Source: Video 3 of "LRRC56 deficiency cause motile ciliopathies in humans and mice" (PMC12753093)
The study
The authors study a patient with a homozygous frameshift variant in LRRC56, make Lrrc56 knockout mice with CRISPR-Cas9 (exons 4-12 deleted), and examine organs and cells that depend on motile cilia or flagella, including sperm.

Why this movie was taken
It is part of the sperm tests on adult males. Cauda epididymides of 8-week-old mice were cut open in PBS and kept at 37 °C for 10 min, and the released sperm were filmed with a 20x phase-contrast objective and a CCD camera. There is no fluorescent marker; the image is greyscale transmitted light, one panel. Movies S3 and S4 are cited together for wild-type and Lrrc56 knockout sperm. The file has no caption or genotype label, so which genotype this is remains unsure. Scale bar 50 µm. No clock is printed and the frame interval is not given; the file has 524 frames, but only about 29 are distinct.

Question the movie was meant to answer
What do the sperm in this sample look like, how many are there, and do they move?

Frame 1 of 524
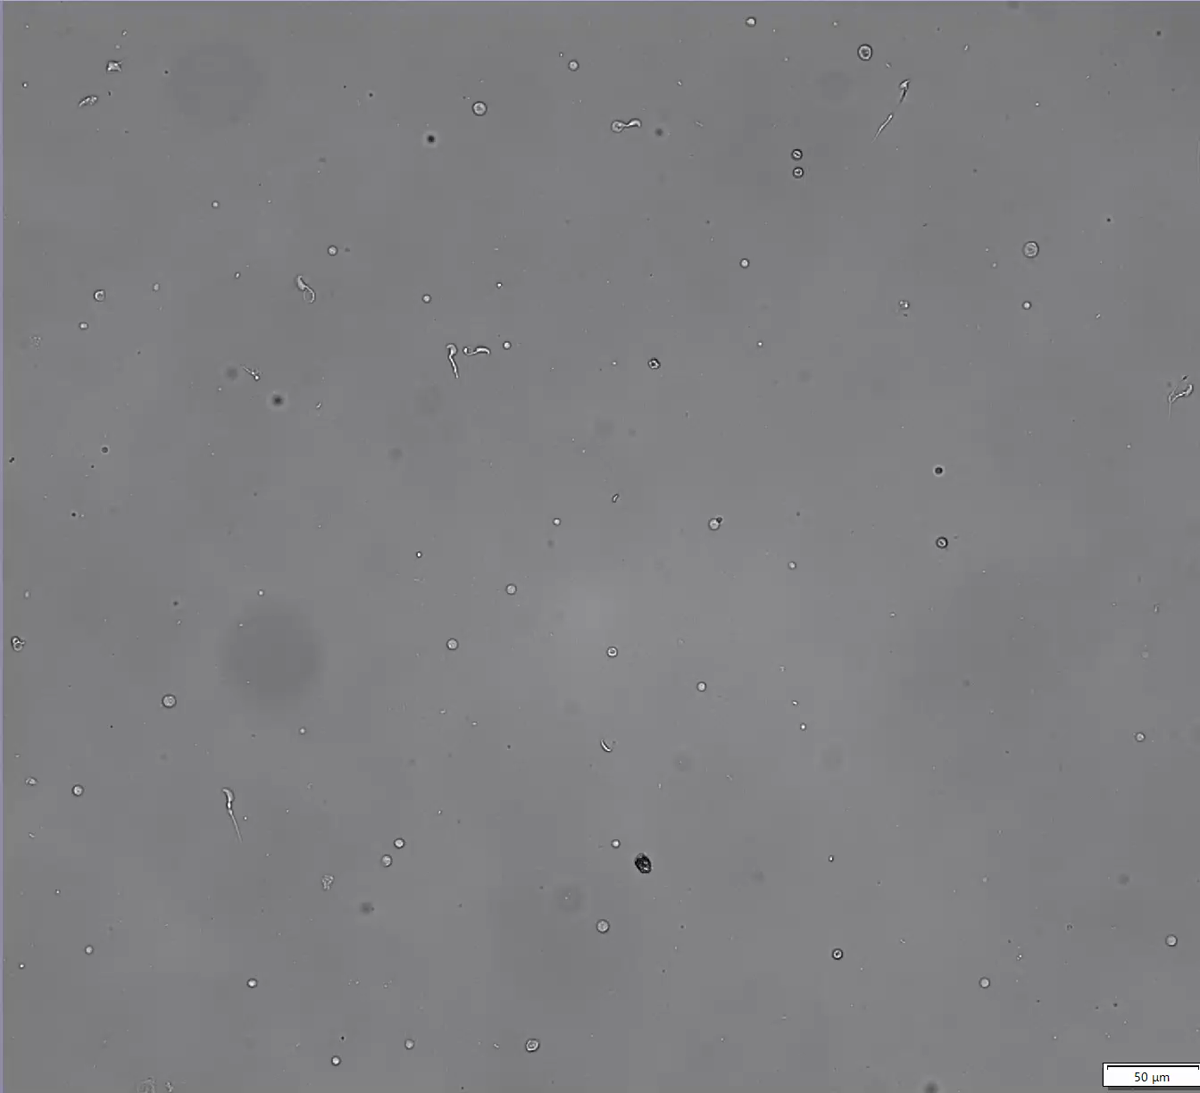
Mouse sperm leave the testis with an assembled flagellum and gain the capacity to swim while passing through the epididymis; the cauda stores them until release. A normal mouse sperm carries a hooked head and a tail of roughly 110-120 µm, built on a 9+2 axoneme with a mitochondria-wrapped midpiece and a fibre-sheathed principal piece. Dynein arms powered by ATP slide the microtubule doublets and bend the tail. LRRC56 has been linked in other work to intraflagellar transport and outer dynein arm delivery, so its loss could impair both how the tail is built and how it beats. The movie tests this in sperm released into warm PBS.

This sample is sparse and abnormal. Only around ten sperm-like cells are recognisable, and by the scale bar most span only about 15-35 µm, with stubby, bent or coiled tails, far short of a normal flagellum. Round bodies a few micrometres across outnumber them, probably shed immature germ cells, residual cytoplasm or blood cells. The shortness is too widespread to be only tails leaving focus, though breakage during release remains possible. Failed flagellar assembly would fit the knockout, but the genotype is unlabelled, and one frame cannot show whether any tail beats.

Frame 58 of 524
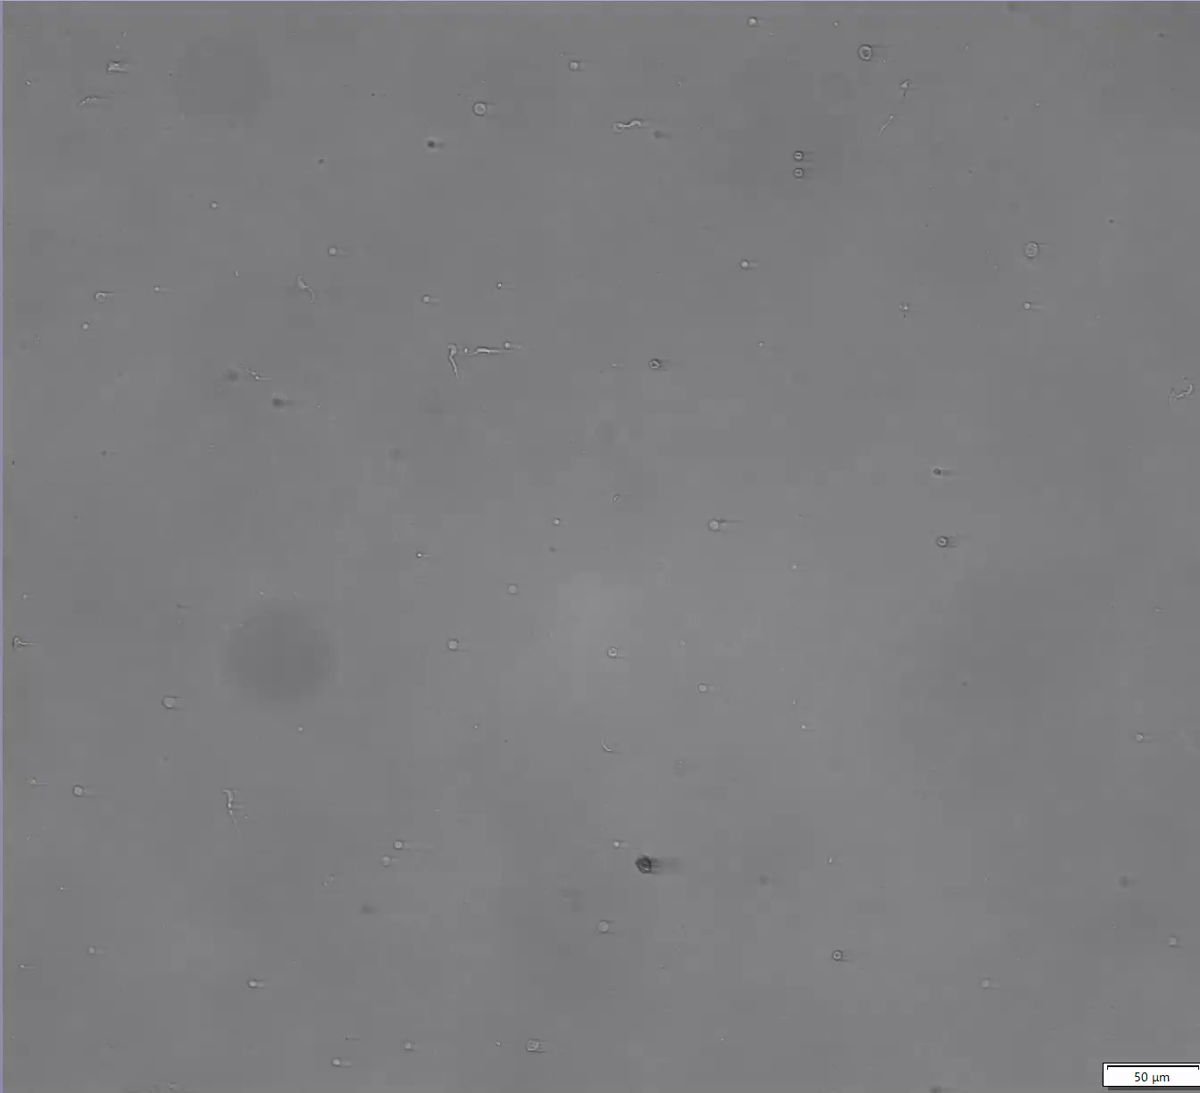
The sperm neither swim nor visibly beat over this interval. The one with the clearest straight tail, the hooked pair lying close together and the coiled cell all keep their place and the same bends, while small free particles shift by only a micrometre or two, as expected from Brownian motion and slow drift. The streaks now trailing from sperm, round cells and debris alike all point the same way, so they reflect a whole-field shift or image blending, not propulsion.

In normal sperm, dynein-driven sliding passes bends down the tail several times a second, so an active tail should be caught in different shapes at different moments. Unchanging bends suggest that these stubby tails generate no effective force, probably because the axoneme is badly assembled or lacks working dynein arms. Dead or damaged cells, or cells stuck to the glass, would look the same, and sparse sampling could miss a faint or intermittent twitch. The result fits the knockout but does not establish the genotype.

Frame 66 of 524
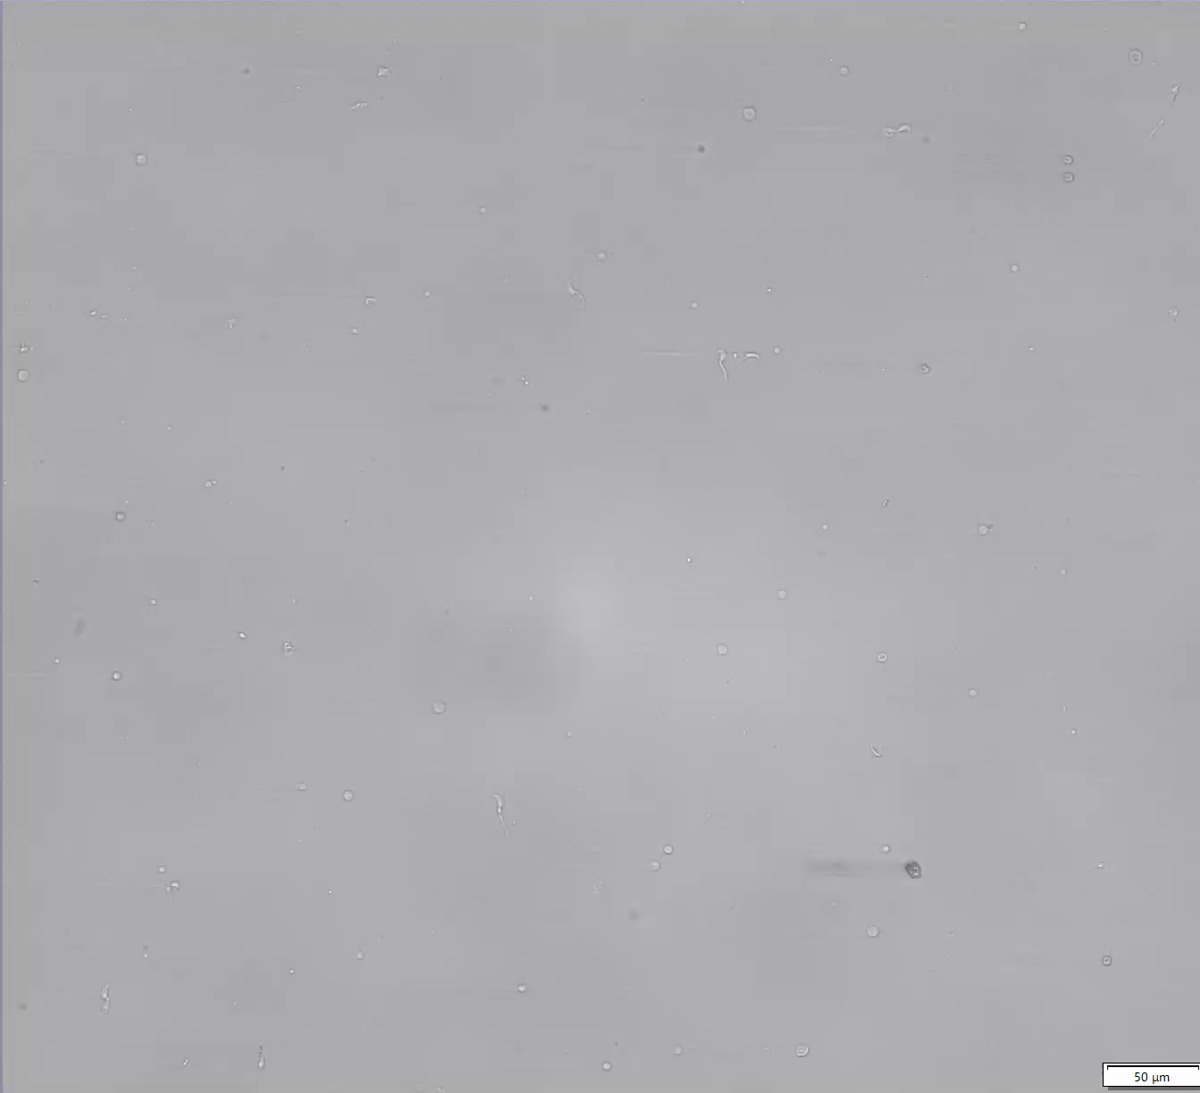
The sperm still show no swimming. Sperm, round cells and debris all move about 145 µm in the same direction with their spacing unchanged, including particles at other focal depths, so the operator has probably moved the stage. This supports the earlier reading of the streaks as whole-field motion. A motile sperm would have left this shared pattern, and none does. The upright hooked sperm beside its horizontal neighbour, and the curved cells nearby, reappear with essentially the same bends, so there is still no sign of a propagating wave in the tail.

The newly exposed strip adds a sampling check: it holds only about five more sperm-like cells or fragments, again short or bent and outnumbered by round bodies and particles. Scarcity and malformed tails therefore extend beyond the first field. Low output of intact sperm with failed tail assembly is a likely explanation, and would suit the knockout, but damage during release remains possible. Cells just entering view cannot yet be judged for beating.

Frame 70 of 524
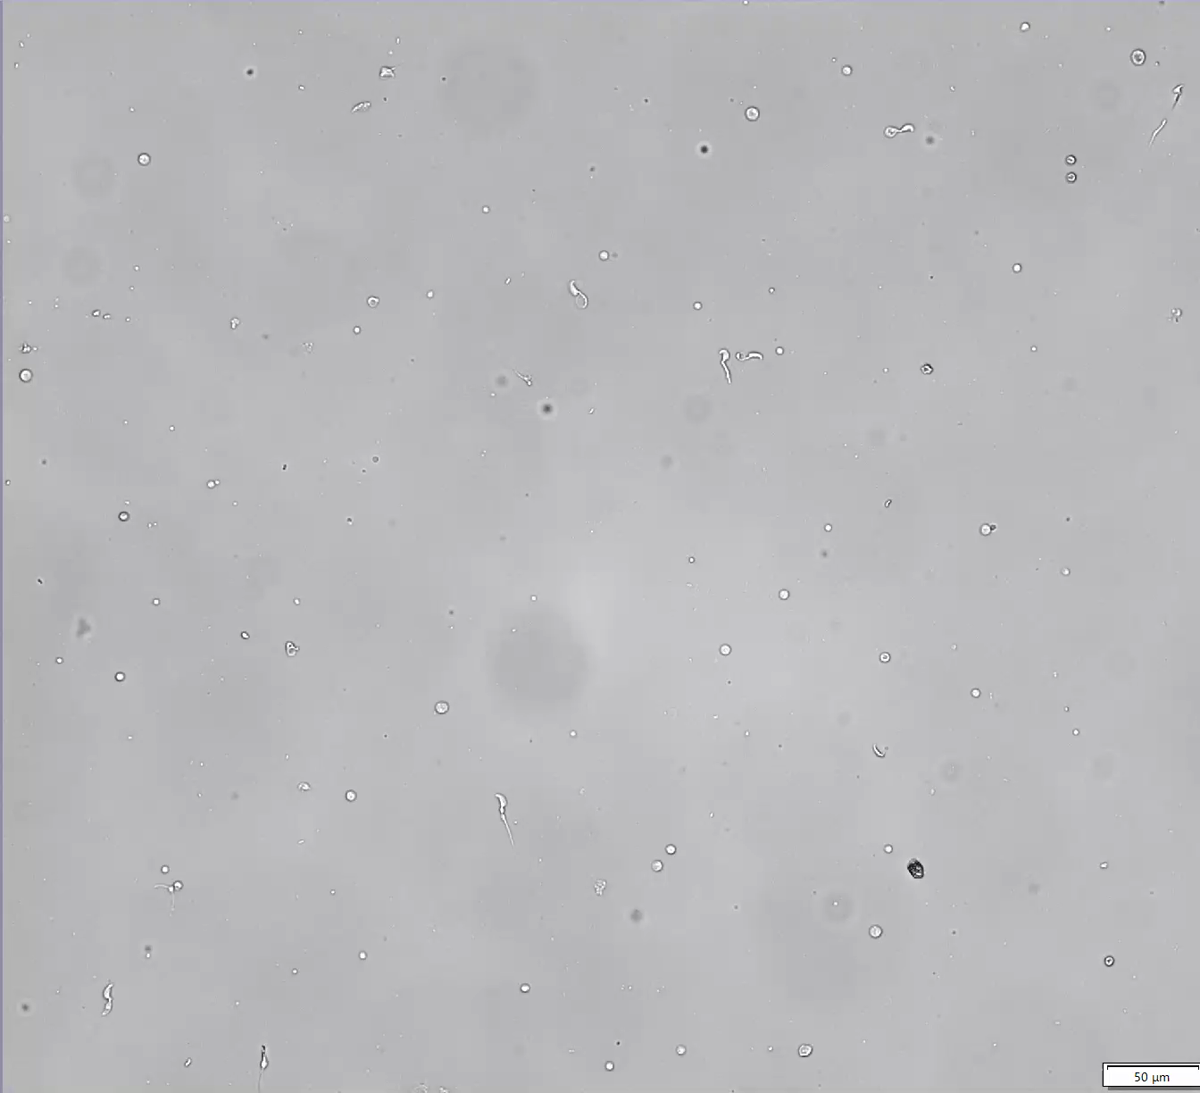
The sperm remain immobile now that the stage has stopped. Sperm, round bodies and debris share only a slight residual shift, and each sperm keeps its position relative to its neighbours, including cells at the field edges. No tail shows a convincing change of bend; the apparent gain in tail detail comes from the image clearing after the move.

The clearer view strengthens the case for malformed flagella. The best-resolved sperm has a hooked head, a lumpy neck and a tail that tapers out at about 25-30 µm overall, while another folds back in a tight loop and one is dumbbell-shaped. The lumps and rounded end may be retained cytoplasm or coiled tail. In other mouse mutants, failed intraflagellar transport during spermiogenesis leaves similarly short, irregular tails, so a comparable assembly defect is plausible here. Very thin tail ends could still escape detection, and breakage or cell death remains possible; genotype is unconfirmed.

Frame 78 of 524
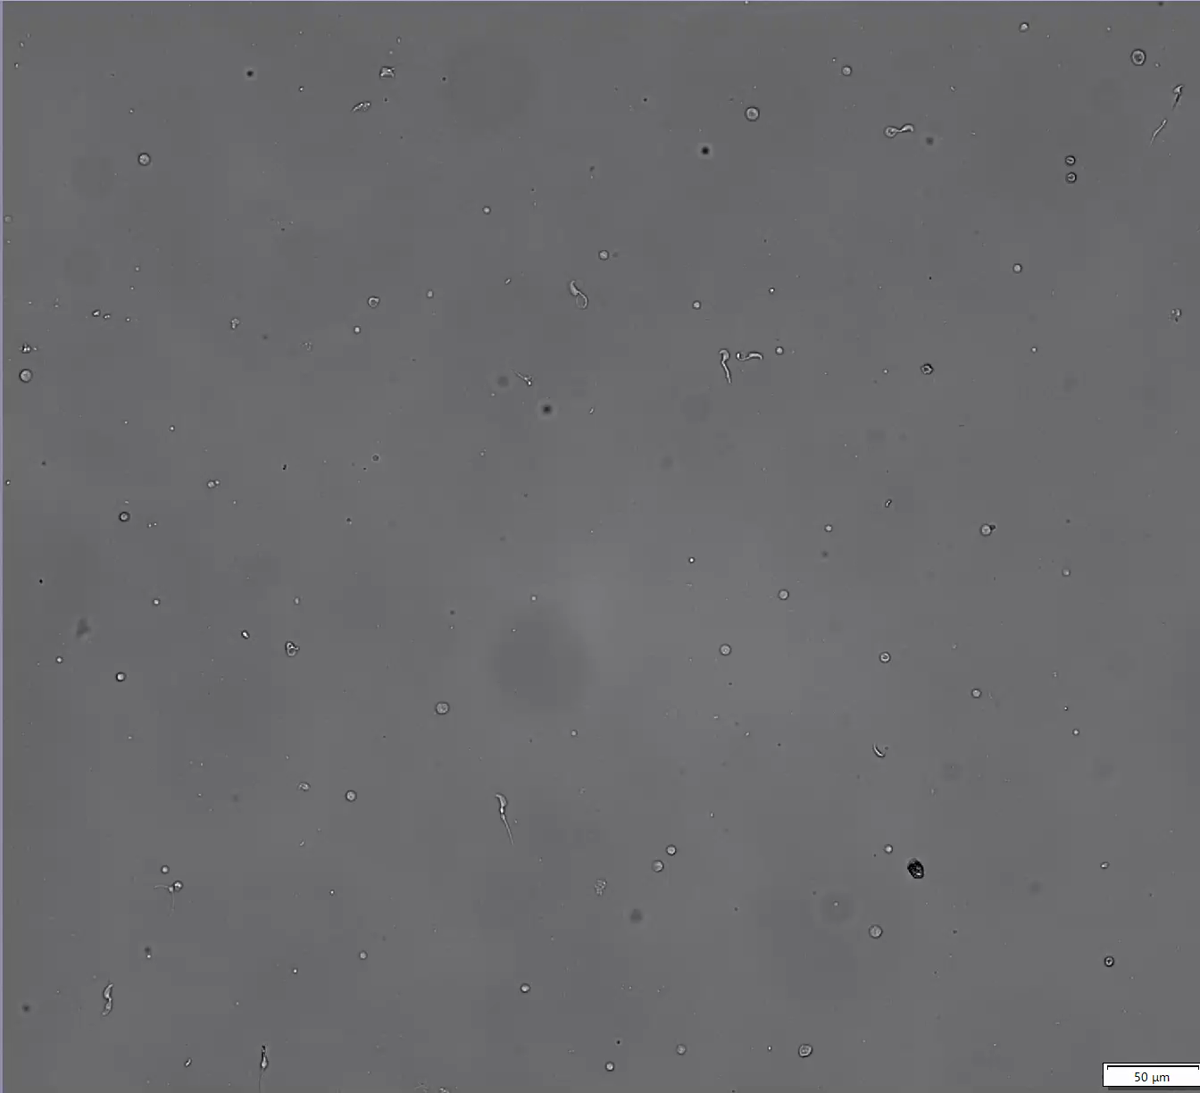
The sperm still do nothing measurable. The hooked cell with the tapering tail, the looped cell, the dumbbell-shaped one and the pair lying side by side all keep their positions and bends. The whole field has darkened, sperm and empty medium alike, so fainter tail tips here reflect the lighting and not shortening.

Some tiny particles do change: a small dark rod near the edge of the field now looks compact, probably because it tumbled. Thermal motion therefore seems to continue in the fluid while the sperm hold their shape, which suggests the stillness is not just a repeated image. A cell fragment beside a round body carries two hair-thin filaments about 10 µm long, and these also keep their angle. They may be frayed or misassembled tail pieces, though their identity is uncertain. Absent dynein-driven bending remains a likely explanation, but death or sticking to the glass is not excluded.

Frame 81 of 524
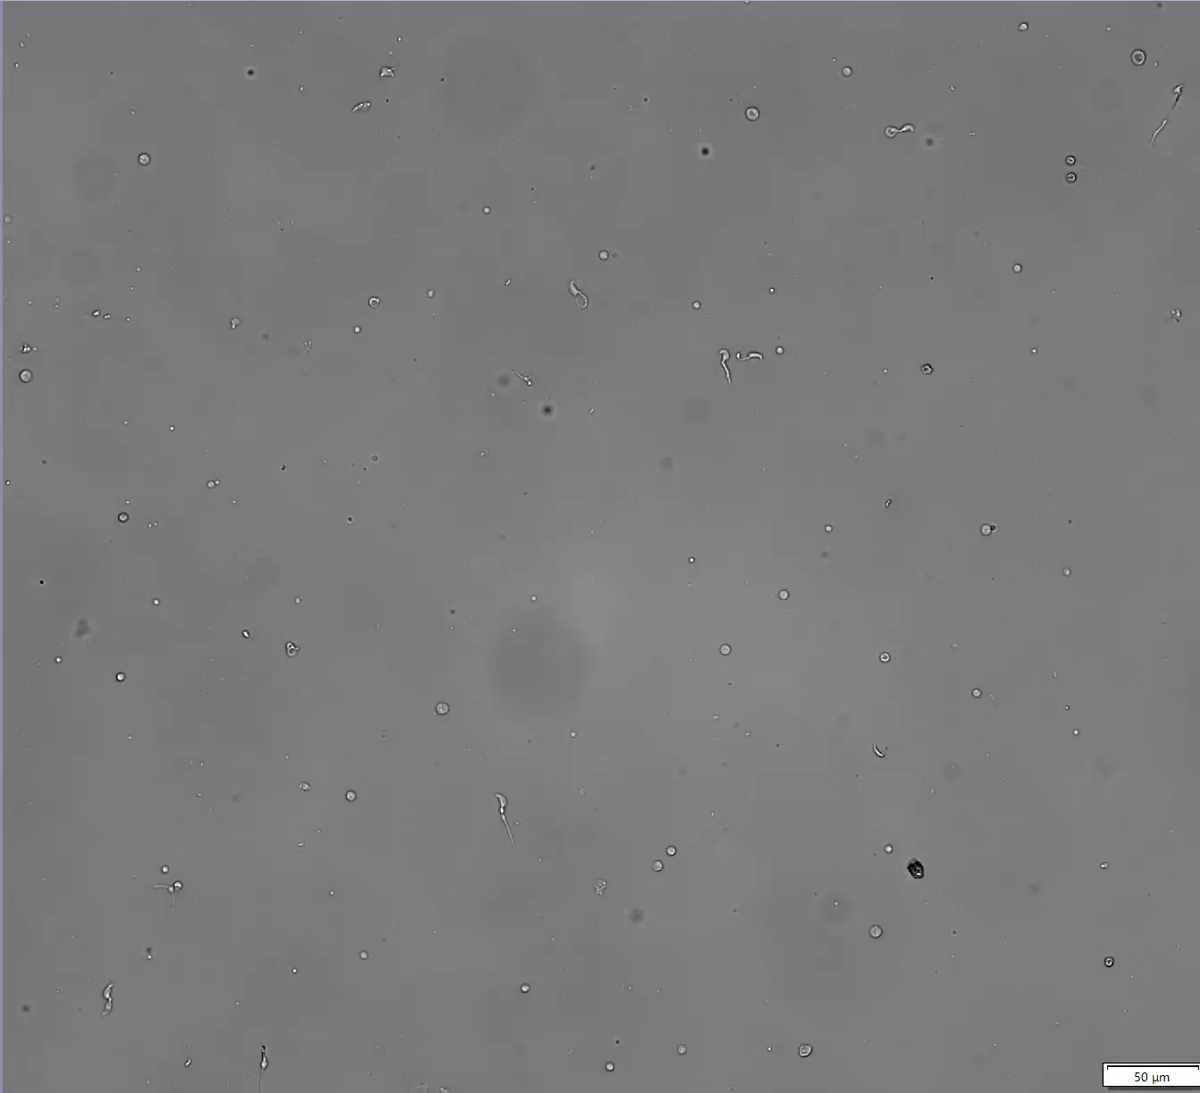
The sperm still generate no movement: the hooked cell with the tapering tail, the looped cell, the dumbbell-shaped one and the side-by-side pair all keep their place and bends, while a few tiny particles jitter by about a micrometre. The light has recovered, and the tapering tail ends where it did before, which supports the earlier view that the dimming did not reflect a change in the cells.

The clear view helps separate head from tail. This sperm's head is roughly 8 µm long and hooked, close to a normal mouse head, but the tail reaches only about 18-20 µm, roughly the length of a normal midpiece alone. Head shaping therefore seems to have proceeded much further than tail building, which would fit a defect in flagellar assembly, though a tail broken during release could look similar. One cell has a thin tail running out of view, so its length cannot be judged.

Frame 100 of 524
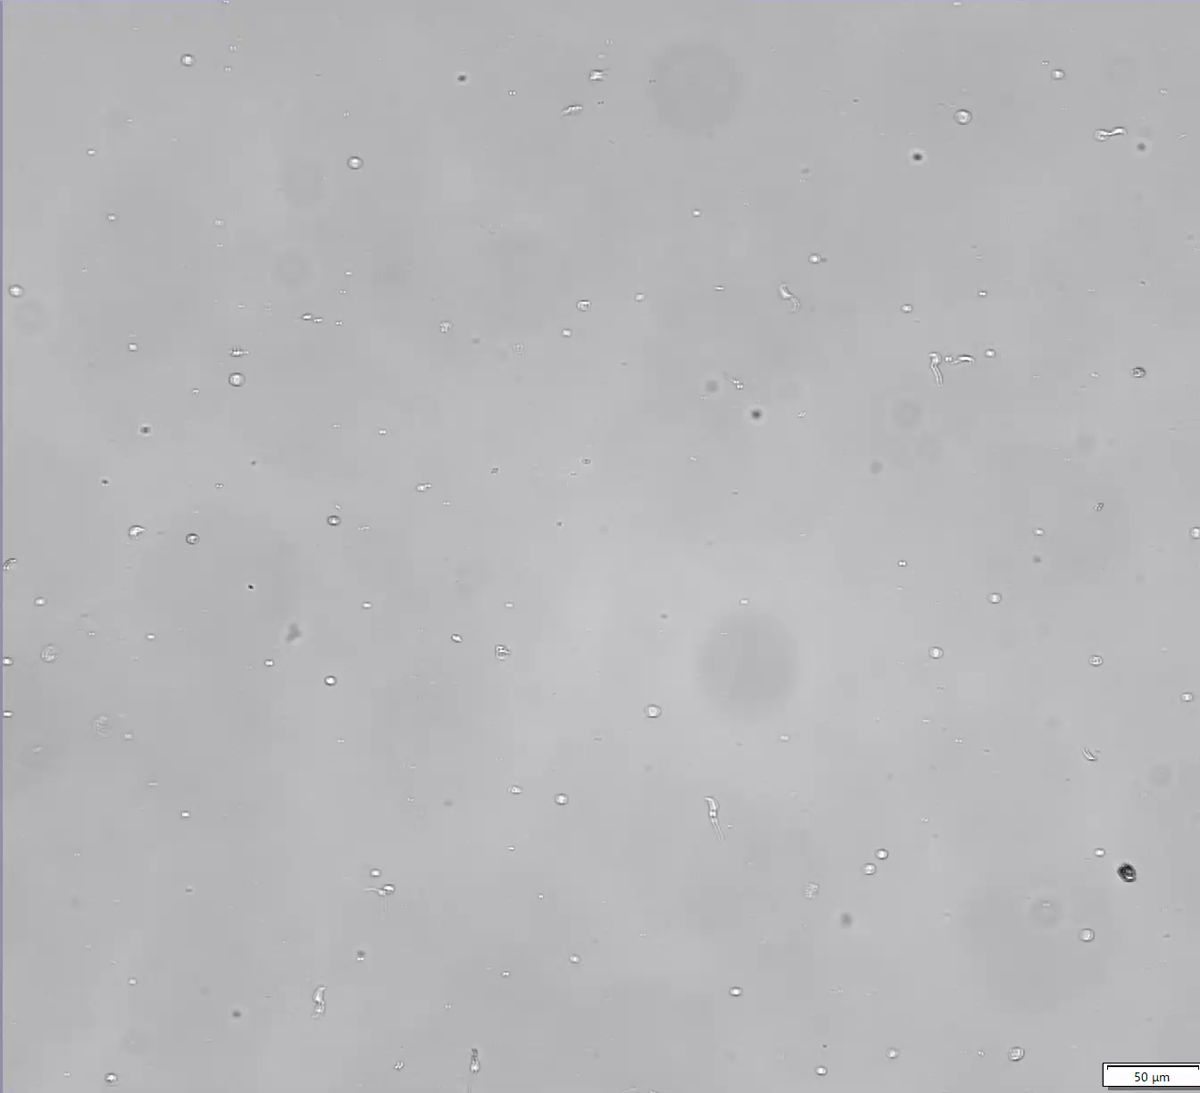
The sperm still show no self-propulsion. The hooked cell with the tapering tail, the looped cell, the dumbbell-shaped one and the side-by-side pair have all moved about 110 µm in the same direction, together with round bodies, debris and out-of-focus specks, and their spacing has not changed. This is another stage move. A sperm swimming even slowly should have slipped against its neighbours, and none visibly does. The tapering tail now looks doubled, but the round bodies are doubled along the same axis, so this is motion blur and not a split axoneme or a beat; small twitches cannot be judged here.

The newly exposed strip holds mostly round bodies, a few pale granular ones and perhaps one or two curved fragments, with no clear sperm bearing a full tail. Intact sperm therefore remain scarce across a wider area, probably through poor production or loss of malformed cells before storage in the cauda, although uneven dispersal on the slide could contribute.

